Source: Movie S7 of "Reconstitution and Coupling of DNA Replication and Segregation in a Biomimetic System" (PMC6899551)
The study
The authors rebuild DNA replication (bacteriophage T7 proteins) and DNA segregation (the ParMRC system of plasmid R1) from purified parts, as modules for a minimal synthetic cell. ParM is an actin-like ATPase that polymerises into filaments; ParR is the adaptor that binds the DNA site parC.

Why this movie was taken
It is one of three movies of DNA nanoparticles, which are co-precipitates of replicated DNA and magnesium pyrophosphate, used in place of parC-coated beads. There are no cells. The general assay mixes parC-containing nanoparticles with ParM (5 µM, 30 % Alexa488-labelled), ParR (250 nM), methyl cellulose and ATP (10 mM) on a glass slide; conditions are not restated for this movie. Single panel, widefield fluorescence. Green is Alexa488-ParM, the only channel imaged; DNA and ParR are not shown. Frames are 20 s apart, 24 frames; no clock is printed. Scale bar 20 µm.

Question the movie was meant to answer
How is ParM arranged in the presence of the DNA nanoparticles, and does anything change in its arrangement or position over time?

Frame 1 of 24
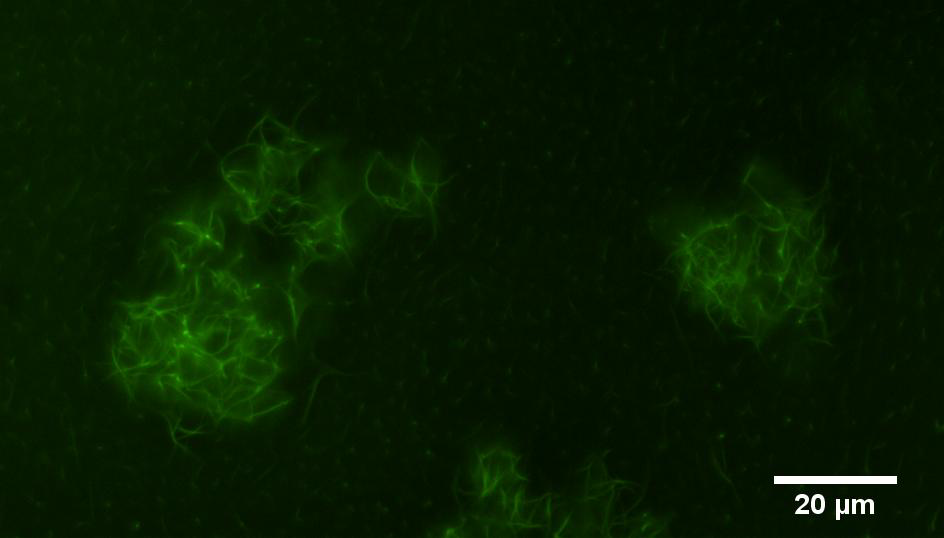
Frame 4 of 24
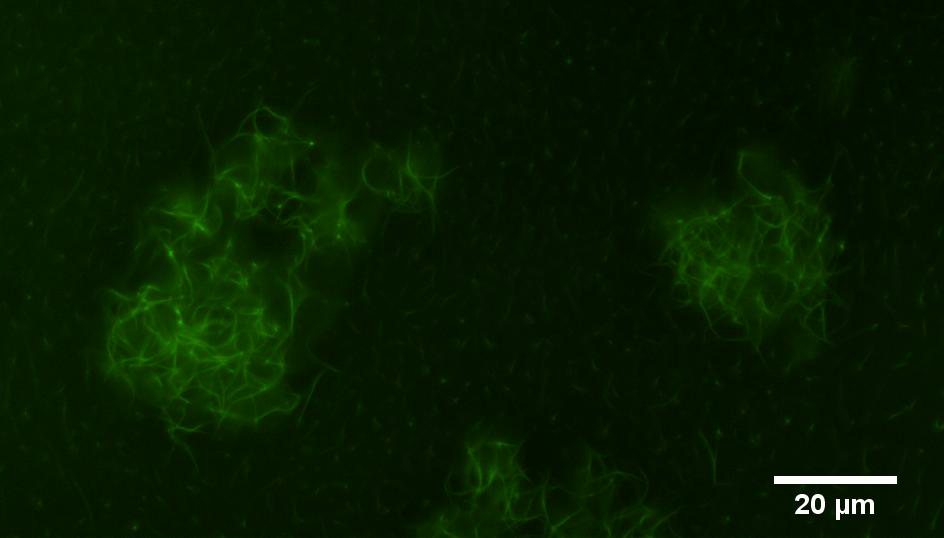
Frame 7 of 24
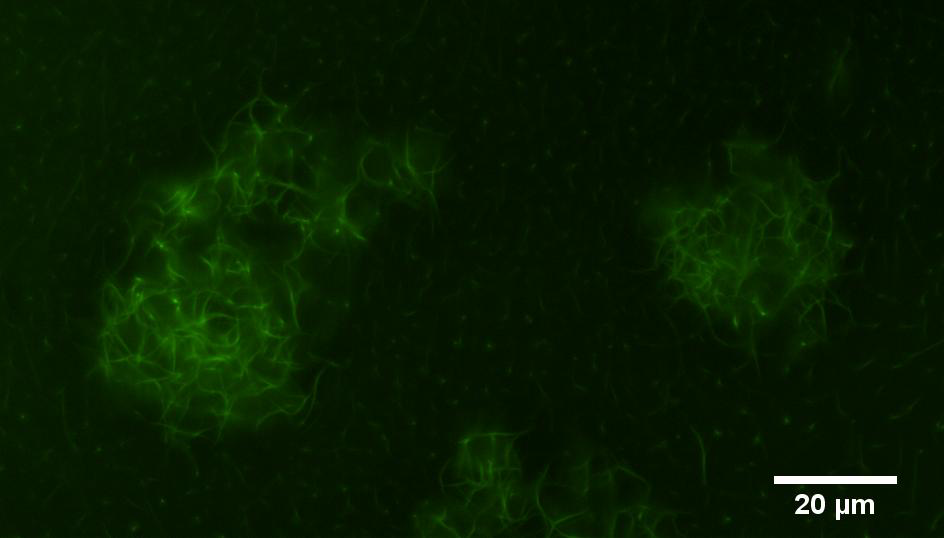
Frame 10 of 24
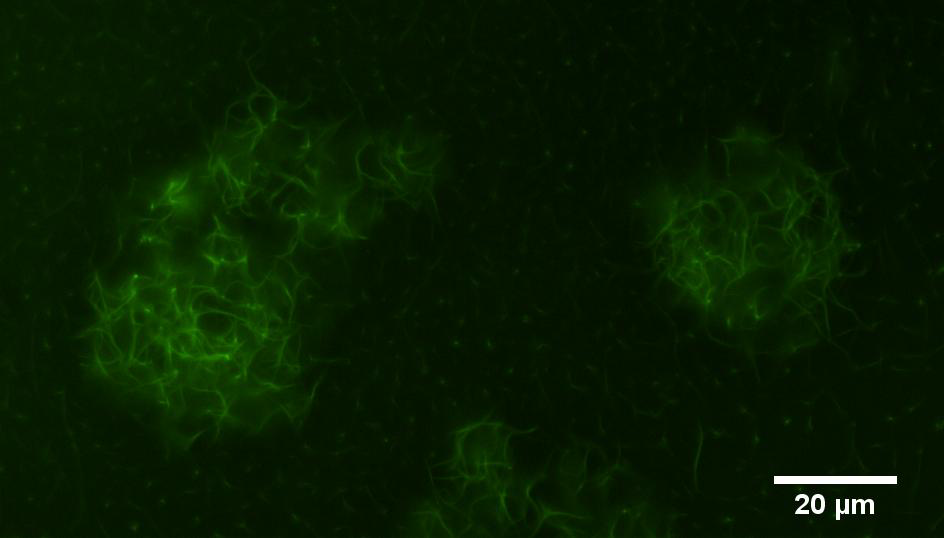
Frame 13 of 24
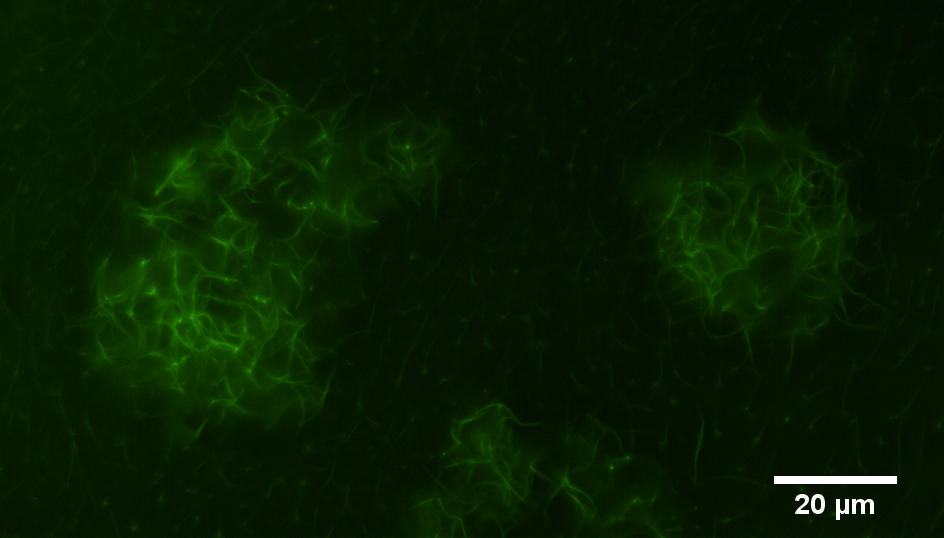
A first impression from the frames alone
ParM meshes dilate as whole connected bodies, with internal nodes spreading apart. Seen: opposite margins of each mesh move outward, gaps between strands widen, and nodes inside the mesh separate. The separate mesh widens from about 26 to 36 µm over the movie, mostly by about frames 13-16. Strands are not simply added at the rim. Established: ParR-capped ParM filaments grow by insertion at the ParR-bound end, and antiparallel pairs push cargo apart. Inference: many short spindle-like links growing at once would make the mesh dilate, a many-cargo version of segregation. Swelling or relaxation of a compressed aggregate would look similar. The slowing could reflect ATP or subunit limits, longer strands that buckle, or entanglement.

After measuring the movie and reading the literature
Protein meshes around DNA particles spread from within
Two tangles of bacterial DNA-pushing filaments around DNA particles widen by about a fifth in three minutes because their inner junctions all move apart, not because strands are added at the edge; the source paper already reports that such meshworks push groups of particles apart, and what drives the widening was not tested here.

What cannot be tested comes first: no movie shows these meshes without ParR, without parC or with an ATP analogue, and the DNA is not imaged. What drives the widening is therefore inferred.

The movement itself is real. In two of the three bodies measured, the separate mesh and the lower lobe of the large network, junctions inside the mesh move apart by about 18-27 % in three minutes, whether they began a few or more than 20 µm apart (30 of 34 and 55 of 60 nodes tracked). Outward speed in the separate mesh rises nearly in proportion to distance from its centre, and imposed stretches are correctly recovered. The reader's own test thus favours distributed extension over rim growth. The distance between the two meshes stays at 84-85 µm, so neither magnification nor a field-wide flow explains it.

The claim must be narrowed. The upper lobe stretches mainly sideways and less over long distances, so the large network is not one dilating body. The separate mesh is nearly still inside after frame 16, while its rim moves on. In S8 two of four meshes spread clearly, more weakly and less uniformly; in S6 spreading is local and tracking poor. S8 is probably another region of this recording.

The likeliest cause, about 70 %, is the one the authors give: ParM bundles bridging DNA particles lengthen and push. Clusters of parC beads disperse similarly in S2, and a bead pair is driven apart in S1. Strands do not simply straighten. But the evidence stops there. A merely magnified image would give the same strand lengthening. Over frames 1-10 total light rose only 12 % in the large network and not at all in the separate mesh, although links grew about 24 %. The separate mesh also sharpened, as flattening onto the glass would give. Swelling, with filaments sliding in bundles, and settling remain open. An apparent tenfold slowing against a free spindle was withdrawn, since it rested on one spindle of doubtful timing and S2 links are only about twice as fast.

The paper says these particles "formed a dense dynamic meshwork that could push and disperse groups of nanoparticles", citing Movies S6-S8, and Fig. 6C shows it. Only the measurement of strain and its decay is added. This is the behaviour the movie was published to show, so interest is low.

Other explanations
1) Passive swelling or relaxation of a compressed tangle, links sliding: not excluded; same strain field and decay, and the near-flat light favours it. Against: active pushing in S1/S2. About 0.15. 
2) Settling/flattening onto the glass: not excluded for the separate mesh (light flat, sharpness 0.052 to 0.072, mostly increasing); large network sharpness falls, 0.078 to 0.066. Main cause about 0.1; could contribute. 
3) Unbending of fixed strands: tortuosity does not fall. Under 0.05. 
4) Rim-only growth: refuted for the separate mesh and lower lobe, frames 1-10; in frames 16-24 the separate mesh moves mainly at its rim. 
5) Zoom, focus breathing or field-wide flow: refuted. 
Slowing: global ATP loss unlikely, since the large network in the same fluid continues and bead spindles last about 24-30 min (Fig. 2H), but reaction age is unknown. Buckling, entanglement and local supply are untested.

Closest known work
PMC6899551 (opened, source): nearest known; same phenomenon and explanation in words and Fig. 6C. What is left as new is only the measurement: near-uniform internal strain in two bodies and its decay. PMC3082516 (opened, passages): actin filaments growing between magnetic colloids separate them; same principle of growing filaments pushing cargo, but linear chains, actin, controlled force, no mesh. PMC11164925 (opened for keywords only; no text on network dilation returned): ParMRC segregation in vesicles. PMC5615920 (abstract only, not opened): theory of when disordered filament networks contract or expand. The earlier bead reconstitution by Garner et al. could not be opened and is not relied on.

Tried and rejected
Dropped after re-checking: that links lengthen about ten times slower than a free spindle. It rested on one S1 spindle whose frame timing disagrees with Fig. 2F by eye, and linked bead pairs in S2 are only about twice as fast. Dropped: that rising light in the large network supports growth; over frames 1-10 it lags strand length. Dropped: contour length as evidence against swelling; a magnified image gives the same value. Narrowed: S6 and S8 as repeats, because pair tracking is weaker than the affine fits of a check, and S8 mesh radii rise only 3-7 %. Phase correlation of background failed for drift. S7/S8 overlap search found none (best 0.25 against 0.88 positive control). S1 detections at frames 14-15 and 34 are edge errors. The separate mesh's contour ratio (1.35, n=30) is too uncertain to use.

